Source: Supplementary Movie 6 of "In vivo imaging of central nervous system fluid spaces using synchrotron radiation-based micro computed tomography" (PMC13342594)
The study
The authors develop fast synchrotron X-ray tomography to image the cerebrospinal fluid (CSF) spaces of the whole brain in living, anaesthetised mice, and use it to follow anatomy, contrast agent spread and tissue motion.

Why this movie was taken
It is part of the work on tissue motion, using repeated scans without cardiac gating. A ventilated 12-week-old male C57BL/6J mouse (CA019) received a barium nanoparticle contrast agent through a cannula in the right lateral ventricle (about 0.25 µl/min up to 5 µl, then 0.02 µl/min). The movie shows the left, non-infused lateral ventricle in three orthogonal slices; which panel is which plane is not stated. The lower right quadrant holds the scale bar (1 mm) and clock, apparently minutes after infusion start. Brighter means higher X-ray attenuation, so more barium; the choroid plexus, a filamentous tissue inside the ventricle, is not enhanced. Each scan took 32 s; one per minute, except a 2 min step between 30 and 32 min. Scans were rigidly aligned; voxel 8 µm. The legend says beamline ID17, the paper says BMIT.

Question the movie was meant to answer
Does tissue inside the ventricle change position or shape over minutes, and if so how?

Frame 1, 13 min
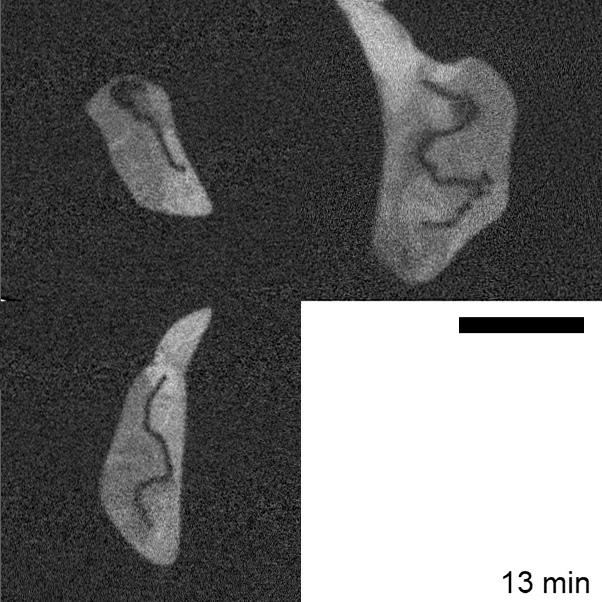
The left lateral ventricle is a cerebrospinal fluid (CSF) chamber lined by ciliated ependyma, and the choroid plexus hangs inside it. In general, the plexus is a folded epithelial sheet over a core of leaky capillaries. It secretes CSF and is anchored along one edge, leaving much of the sheet free in the fluid. Arterial pulsation, breathing, secretion and ciliary beating can all move CSF, which normally drains through the interventricular foramen into the third ventricle.

Barium infused on the opposite side has already reached this ventricle, so the two sides communicate. Fluid is brightest in the tapering channel, probably toward the foramen, and dimmer deeper in the chamber, so mixing is incomplete. In the elongated slice, the fluid is brighter on one side of the plexus than the other, suggesting that the sheet hinders exchange. The plexus stays dark, consistent with its epithelium excluding nanoparticles, and is thrown into folds spanning roughly half a millimetre.

If the clock counts from infusion start, about 3 µl has been delivered and the faster phase continues. Each 32 s scan averages many heartbeats and breaths, so the series will test for slower repositioning of the plexus. This single frame cannot show motion; it sets the reference shape.

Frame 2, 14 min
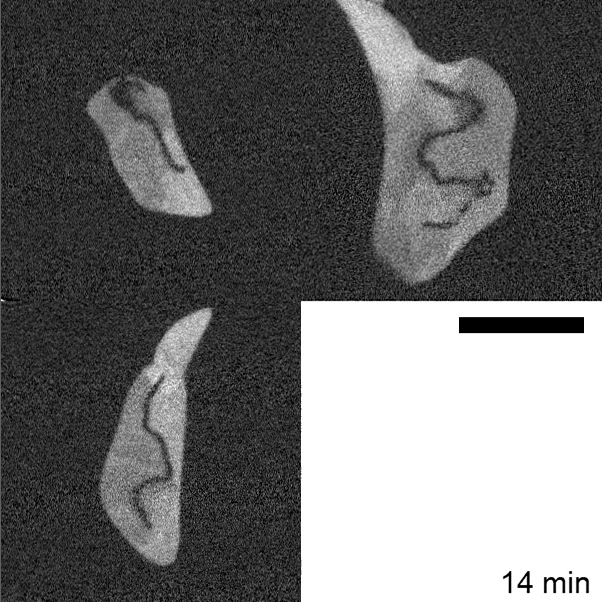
The choroid plexus has shifted locally within a ventricle whose walls held still, so this looks like the sheet flexing, not the whole brain moving. In the broad slice, the upper fold nearest the channel bows about 40 µm further toward the opposite wall and comes to a sharper bend, while the middle bend and far tip stay nearly in place. In the elongated slice, the sheet keeps almost the same course, though its upper end lies about 10 µm closer to the adjacent wall.

Such uneven displacement fits a thin, partly tethered sheet pushed by slow CSF currents or small pressure differences, though vascular filling could also bend it. The lower limb now looks broken beside a denser knot; most likely the folded sheet has tilted partly out of the slice, since tearing would be unlikely. The plexus is also crisper, because it stands against brighter fluid and perhaps because it moved less during this scan.

Barium is still arriving everywhere. Relative to the surrounding brain, CSF brightness rises by about a fifth in the deeper chamber and an eighth in the channel, which remains brightest, so mixing is still incomplete.

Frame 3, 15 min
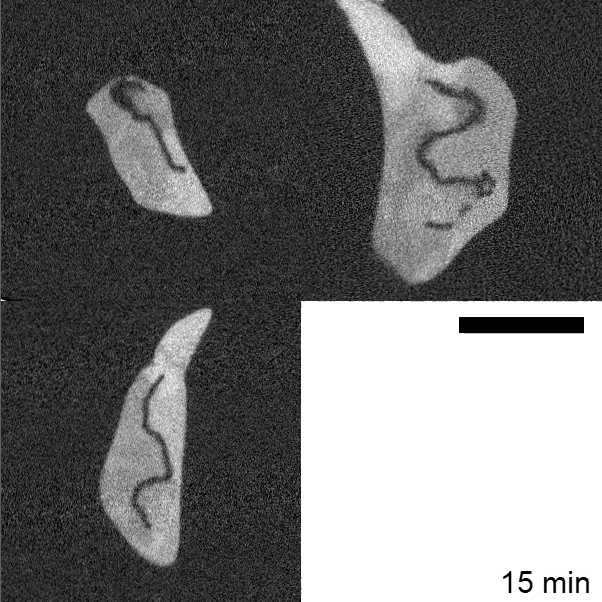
The choroid plexus mostly keeps the shape it took a minute ago, but its upper part is still creeping. In the broad slice, the upper fold's outer bend stays where it was and is better defined, while the limb between that bend and the free-looking end moves about 15 µm closer to the adjacent wall. The upper end in the elongated slice also moves about 15 µm toward its wall. The middle bend follows nearly the same course. The earlier flexing has therefore not reversed and advances slowly, which suggests a slow change of position more than a swing back and forth, though three scans cannot settle that.

The far limb beyond the knot does change: its faint links have gone, leaving a short isolated piece and a separate tip segment. Because these pieces stay almost in place, the sheet has probably tilted or slid slightly further out of the slice.

Fluid in the deeper chamber and in the channel brightens again, consistent with barium still flowing in and mixing inward. In the elongated slice, the side facing away from the brighter fluid remains dimmer, so the plexus may still be slowing exchange.

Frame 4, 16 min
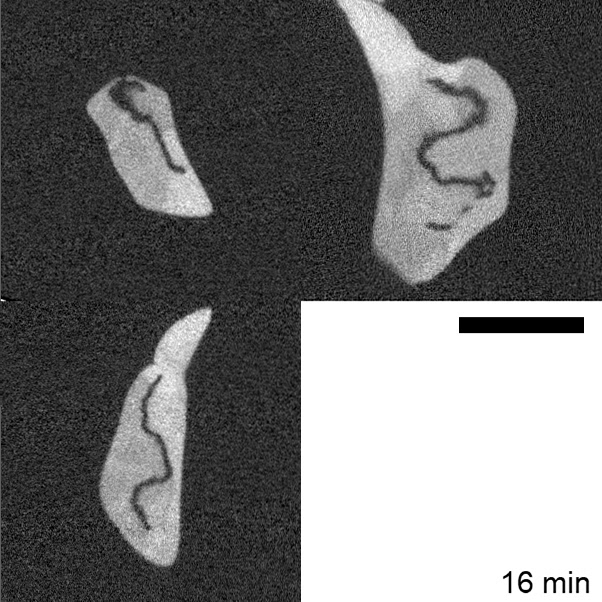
The upper part of the choroid plexus keeps drifting at a steady pace. In the broad slice, the upper fold's outer bend moves a further 25 µm outward and becomes slightly squarer, and the limb leading to its free-looking end rises about 20 µm toward the adjacent wall. The upper end in the elongated slice moves about 12 µm toward its own wall. The middle bend, knot and tip segment stay within a voxel or so of where they were, and the ventricle walls hold still. A slow, same-direction creep over several scans suggests a sustained gentle push, such as a small pressure difference or steady flow, more than a passing jolt; gradual vascular filling could also produce it. The gap in the far limb does not widen, so the sheet has probably stopped tilting there.

The fluid is still redistributing. CSF between the upper fold's near end and the adjacent wall is brighter, as if barium-rich fluid is slipping around the end of the sheet. That patch fades abruptly into the deeper chamber, so local mixing is slow. In the elongated slice, the sheet still separates brighter from dimmer fluid, consistent with the plexus hindering exchange.

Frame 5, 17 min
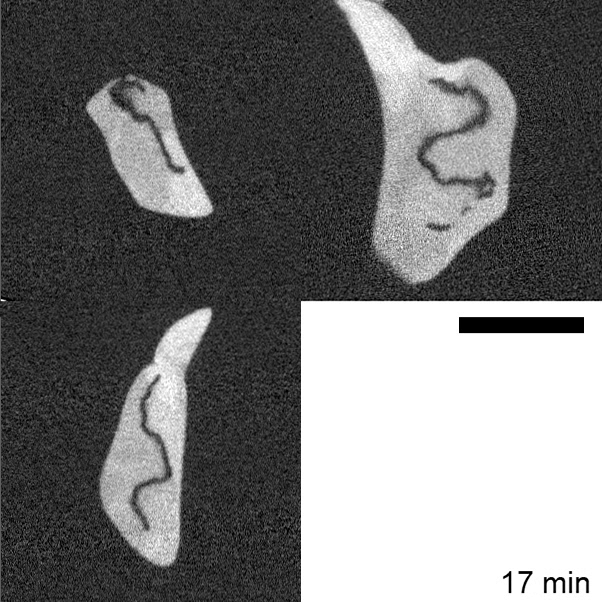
The choroid plexus continues its slow drift while CSF around it keeps mixing. In the broad slice, the middle bend, knot and tip segment stay almost in place and the ventricle walls hold still. The upper fold moves on: its outer bend goes about 20 µm further outward and is rounder than the squarer corner of a minute ago, and the limb toward its free-looking end lies 15–20 µm nearer the adjacent wall. The upper end in the elongated slice creeps about 13 µm in the direction it has followed since the start. The squarer corner was therefore a passing local adjustment on top of a continuing displacement. The fold probably yields most because it is loosely tethered and lies near the channel, where fluid exchange may be strongest.

The small isolated piece looks slightly shorter, at most a minor shift through the slice.

The dim fluid beside the middle bend has brightened and become more even, as has the dimmer side in the elongated slice. Barium is evidently reaching these pockets, but the contrast across the sheet remains, so the plexus probably slows exchange without sealing off either side.

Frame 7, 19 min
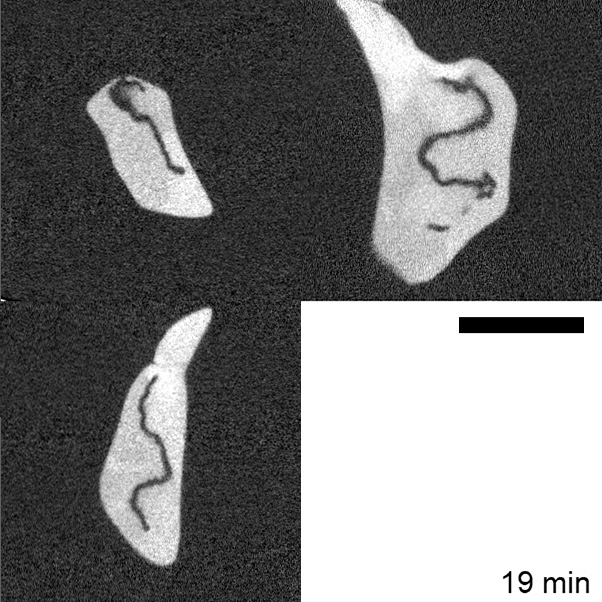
The choroid plexus is still deforming, mostly in the fold near the channel. In the broad slice, that fold's outer bend bows about 20 µm further toward the adjacent wall by 18 min and roughly 10 µm more by 19 min, while the limb beyond it rises about 30 µm at its earlier pace. Its near end becomes fainter and shorter while a small spur appears beside it, probably as the sheet buckles or tilts through the slice.

The upper limb in the elongated slice becomes wavier and its end creeps about 25 µm closer to the wall, whereas the middle bend, knot and ventricle walls barely move. This is local bending of a flexible, unevenly tethered sheet. CSF flow or small pressure differences could drive it, and changing vascular filling remains possible.

The dimmer CSF compartments in both narrower slices keep brightening. Barium is evidently getting past the plexus, so any hindrance to exchange only delays mixing. The channel is still clearly brighter, and a dim streak persists opposite the middle bend, so mixing is incomplete.

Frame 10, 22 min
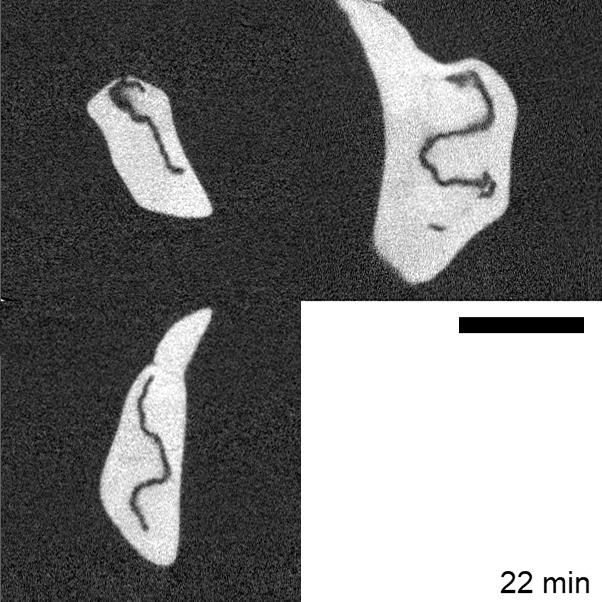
The free part of the choroid plexus near the channel keeps refolding while the rest of the sheet stays nearly still. In the broad slice, the spurred near end shortens, then broadens by 21 min into a dark wedge. By 22 min its corner is sharp and lies 55–60 µm closer to the adjacent wall, with a straighter limb below. The sheet is probably buckling or being cut obliquely there, as thickening of the tissue itself seems less likely. The small isolated piece has faded out, consistent with slight further movement through the slice. In the elongated slice, the upper limb has smoothed, so its earlier waviness was temporary.

If the clock counts from infusion start, the rate fell more than tenfold near 20 min. Two responses appear then: the channel stops brightening, reaching its peak at 19–20 min, and the elongated slice of the ventricle, steady until now, loses about 2% of its area by 22 min. A small loss of infusion pressure would explain the narrowing. The fold, however, keeps its pace through 22 min, so fast infusion is not required for its motion.

The deeper fluid still brightens slightly as the channel levels off, so CSF is more even and mixing is nearing completion, with the channel still somewhat brighter.

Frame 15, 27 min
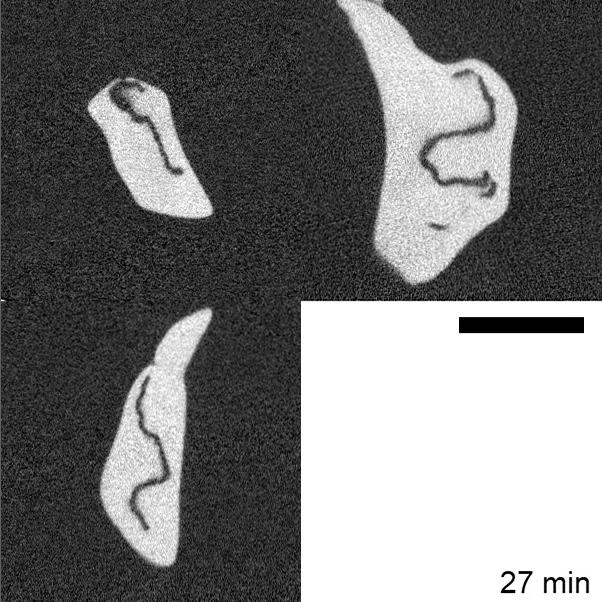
The choroid plexus keeps refolding slowly at its free-looking end near the channel, while its middle bend and far tip segment stay put. In the broad slice, the limb's rise toward the adjacent wall slows sharply after 23 min. The dark wedge persists through 23–24 min, then thins from about 25 min into a slender hook that ends roughly 60 µm shorter by 27 min. This reversible broadening supports the reading that the sheet was buckled or cut obliquely, rather than swollen. The limb below the hook becomes slightly wavier. In the elongated slice, the upper end lies only about 20 µm nearer the adjacent wall, and its limb is wavy again, so that waviness comes and goes.

If the clock counts from infusion start, the drift dies down a few minutes into the slow phase, while smaller refolding goes on. Delayed relaxation could explain the drift; continuing CSF flow or vascular changes could explain the refolding. The ventricle outline changes by only about 1%, so a large volume change is unlikely.

CSF brightness is now nearly uniform on both sides of the sheet, mostly because the richer channel fluid dims while the deeper chamber holds steady. Barium has largely equilibrated within this ventricle, and the plexus still excludes it.

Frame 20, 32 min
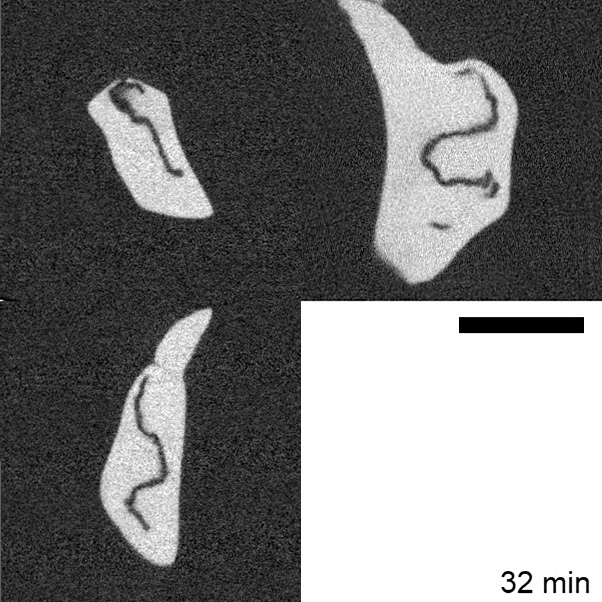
The choroid plexus is still changing shape, and the movement now also shows far from the loose end near the channel. In the elongated slice, the lower bend stays rounded through 29 min and becomes pointed by 30 min; the point then travels on, lying roughly 30–40 µm nearer the adjacent wall by 32 min. The upper limb there smooths again, so its waviness has once more been temporary. In the broad slice, the hook thins and fades, probably by tilting partly out of the slice, and the limb below shifts about 20 µm outward and gains a small step. The middle bend and tip segment barely move.

The ventricle walls move no more than about a voxel, so this remains local bending rather than whole-brain motion. Some shapes persist while others come and go, as expected of a flexible sheet held unevenly. Weak CSF currents or changing vascular filling could drive it; the movie cannot separate them.

CSF stays nearly uniform but dims slightly throughout, so barium is leaving faster than it arrives. That fits dilution by fresh secretion, measured at about 0.85 µl/min in other mice (PMC11809428), far above the slow infusion rate. The sheet is moving without a visible contrast gradient across it.

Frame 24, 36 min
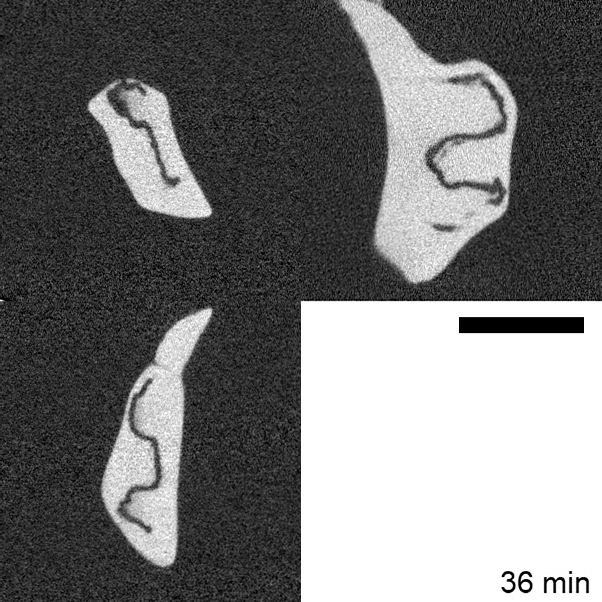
The choroid plexus now shifts as a connected sheet, and the movement includes an abrupt step. Between 33 and 34 min, the upper fold near the channel drops roughly 60–80 µm away from its adjacent wall in the broad slice and its hook lengthens by more than 100 µm. The upper end in the elongated slice jumps about 55 µm the same minute. Both then begin to return. Streaks beside the hook at 33, 35 and 36 min suggest that it also moves within single scans.

Beneath this step runs a slower drift. In the broad slice, the outer bend shifts 60–80 µm toward the nearby wall, and the knot and middle bend about 40 µm, mostly after 33 min. In the elongated slice, the upper limb and both bends shift 30–55 µm the same way, opposite to the jumping end. Faint links reappear between knot and tip segment at 35 min, as expected if the sheet had tilted out of the slice without tearing.

The ventricle itself starts to narrow: in the elongated slice both walls move inward by about 5–20 µm and area falls about 5%. Shrinking room, CSF flow or changing vascular filling could each push the sheet; the movie cannot tell which came first. CSF brightness remains nearly even, so barium cannot reveal which way the fluid moves.

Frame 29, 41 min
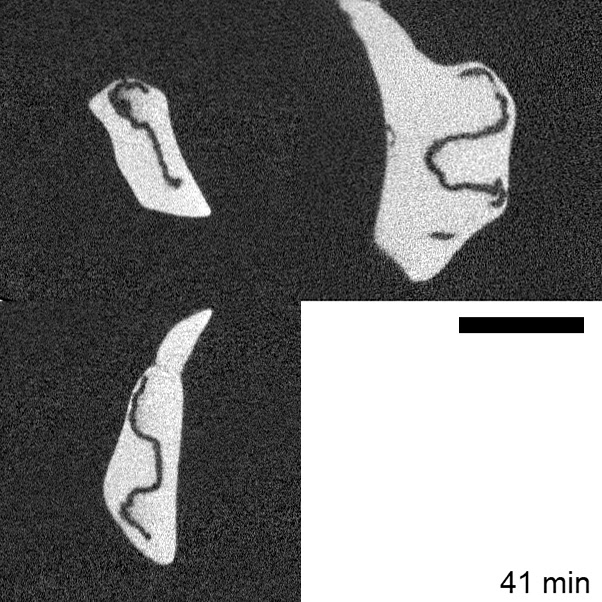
The choroid plexus stops its bulk drift toward the nearby wall, and movement returns mainly to its ends while the ventricle closes in around it. In the broad slice, the middle bend and knot hold still. The knot already lies almost against the wall, which may limit further travel. The far tip segment creeps about 60 µm away from the knot by 39 min, then nearly stops. Its faint links to the knot fade again. Near the channel, the hook moves about 50 µm back toward the outer wall by 38 min, completing its return, while the limb at the bend thins until it looks nearly interrupted, most likely by tilting out of the slice. A small loop enclosing bright fluid appears beside the opposite wall at 38 min, sharpens and persists. It could be a small wall fold or a tissue strand entering the slice; its identity is uncertain.

Narrowing is now clear: both walls of the elongated slice move inward and its area falls another 5–6%, so misalignment alone cannot explain it. Barium signal, which had been fading, rises again, most in the fluid strip beyond the plexus along the wall opposite its drift. Fresh inflow, settling of dense particles or loss of fluid from a shrinking chamber could cause this.

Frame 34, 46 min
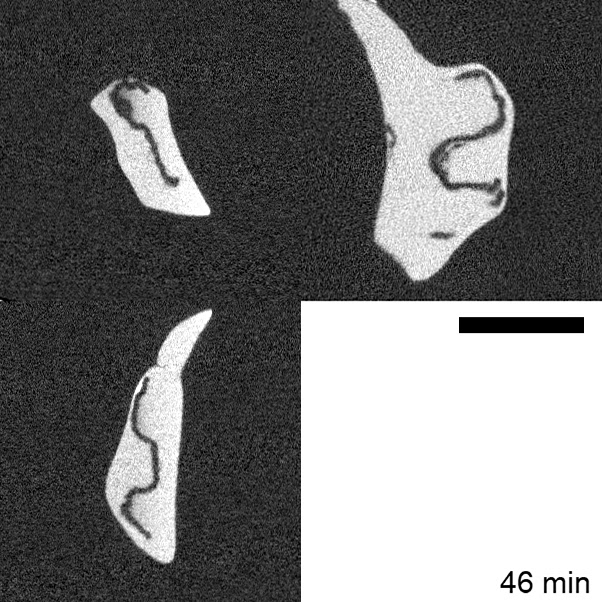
The choroid plexus resumes refolding, now mainly at its middle bend, inside a ventricle that keeps narrowing. In the broad slice, that bend retreats roughly 50 µm toward the nearby wall and rounds out. From 43–44 min a faint second contour lines its inner side and persists, probably because the sheet has tilted into an oblique cut or a neighbouring fold has entered the slice, as local swelling would be less likely to give two lines. The elongated slice agrees: its middle stretch shifts perhaps 25 µm the same way, so the drift only paused at 41 min. The upper fold instead backs off by about 20 µm as the wall beside it moves inward by a similar amount.

Near the channel, the thinned limb is continuous again by 42–43 min, confirming that it had tilted and not broken. The knot loosens into two pieces, while the tip segment stays put. The small wall loop persists, so it is real tissue.

The elongated slice loses another 4–5% of its area. A barium gradient across the plexus has returned: the fluid strip along the wall facing away from its drift brightens steadily, while fluid on the other side hardly changes. Exchange across the sheet is therefore incomplete again, whether the extra barium flows in, settles there or is concentrated.

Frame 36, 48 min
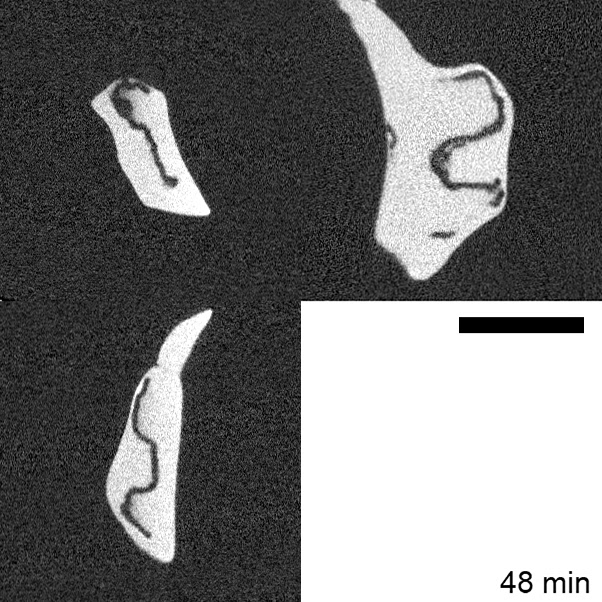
The choroid plexus moves little over these two minutes, and the remaining change is mostly refolding at its middle bend and loose end. In the broad slice, the two contours at the middle bend close up into one thick, mottled band by 48 min while the bend's outer edge stays put. This fits two closely apposed folds, or an obliquely cut sheet, settling together. Near the channel, the hook gains a faint extension of perhaps 100 µm, probably as more of its edge tilts back into the slice.

The middle stretch in the elongated slice moves less than a voxel, so the slow drift has almost stopped there. The knot and tip segment hold nearly still, as does the wall loop.

The ventricle still narrows by about 2% in the elongated and small slices, continuing the earlier trend. The barium gradient across the plexus is also maintained, with the brightest fluid in the strip and corner on the side facing away from its drift. In the broad slice, fluid cupped inside the folds is as bright as that outside. In the elongated slice a rim within roughly 100 µm of the sheet's concave sides is dimmer; partly included or moving tissue probably explains it, although fresh, barium-free secretion would look similar.

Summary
The left lateral ventricle is a CSF chamber in which the choroid plexus hangs as a flexible, folded sheet, tethered unevenly. Barium from the opposite ventricle was already present at 13 min but unevenly mixed, brightest in the channel (probably toward the foramen) and on one side of the plexus. The channel peaked at 19–20 min, and by 27 min brightness was nearly uniform and slowly fading. From about 38 min CSF brightened again and a gradient across the plexus returned, persisting to 48 min. The plexus stayed unenhanced, consistent with its epithelium excluding nanoparticles.

The plexus kept changing shape. From 13 to 23 min its upper part crept steadily toward the adjacent wall, at about 15–20 µm per minute in the broad slice, and then slowed. Between 33 and 34 min its loose end jumped 55–80 µm and returned over about four minutes, while the connected sheet drifted toward one wall. Bulk drift paused near 41 min, then refolding resumed at the middle bend and slowed by 48 min. Pieces that vanished and returned had probably tilted through the slice.

The ventricle narrowed, slightly at 20–24 min and mainly after 32 min. Between 19 and 48 min, area fell about 19% in the elongated slice, 18% in the small slice and 8% in the broad slice.

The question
Yes: the choroid plexus changes both position and shape over minutes. The movie answers this clearly. In the broad slice, the upper fold's outer bend moves 200–250 µm between 13 and 39 min and returns about 25 µm by 48 min. The middle bend and knot move about 100 µm, mostly after 32 min. The elongated slice shows limbs shifting by 100–140 µm. Slow creep, one abrupt step and a partial return show motion without a regular rhythm at this sampling. Uneven displacement, larger than the wall movement, rules out simple whole-brain motion or misalignment.

How it moves is only partly answered. Fixed slices cannot follow tissue points in 3D, 32 s scans average heartbeats and breaths, and one animal cannot identify the driving force.

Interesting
First, the ventricle narrows in two stages. If the clock starts with infusion, the small first step follows the rate reduction near 20 min, so an infusion-expanded ventricle may be relaxing. The larger second stage starts more than ten minutes later, with the plexus step and drift, and needs another explanation, such as brain swelling, vascular change or a decline in the animal. I am confident of narrowing, unsure of cause. Segmenting volume while recording intracranial pressure and vital signs, with different infusion rates and a no-infusion interval, would test it.

Second, the plexus separates brighter from dimmer CSF until about 20 min, and again after 38 min, so it may partition the ventricle and delay mixing. The gradients are clear, but a barrier role is only moderately likely, because entry route alone could produce them. Whole-volume tracer maps compared with flow simulations, with and without the sheet, would help.

Third, CSF brightens again long after the infusion should have slowed, while the ventricle shrinks. Total signal in the two narrower slices stays almost level from 36 min, so fluid loss concentrating the particles is possible; late inflow and settling of dense particles are alternatives. My confidence in the rise is high, in any cause low. Whole-ventricle barium totals, a different head orientation and a dissolved agent would separate them.

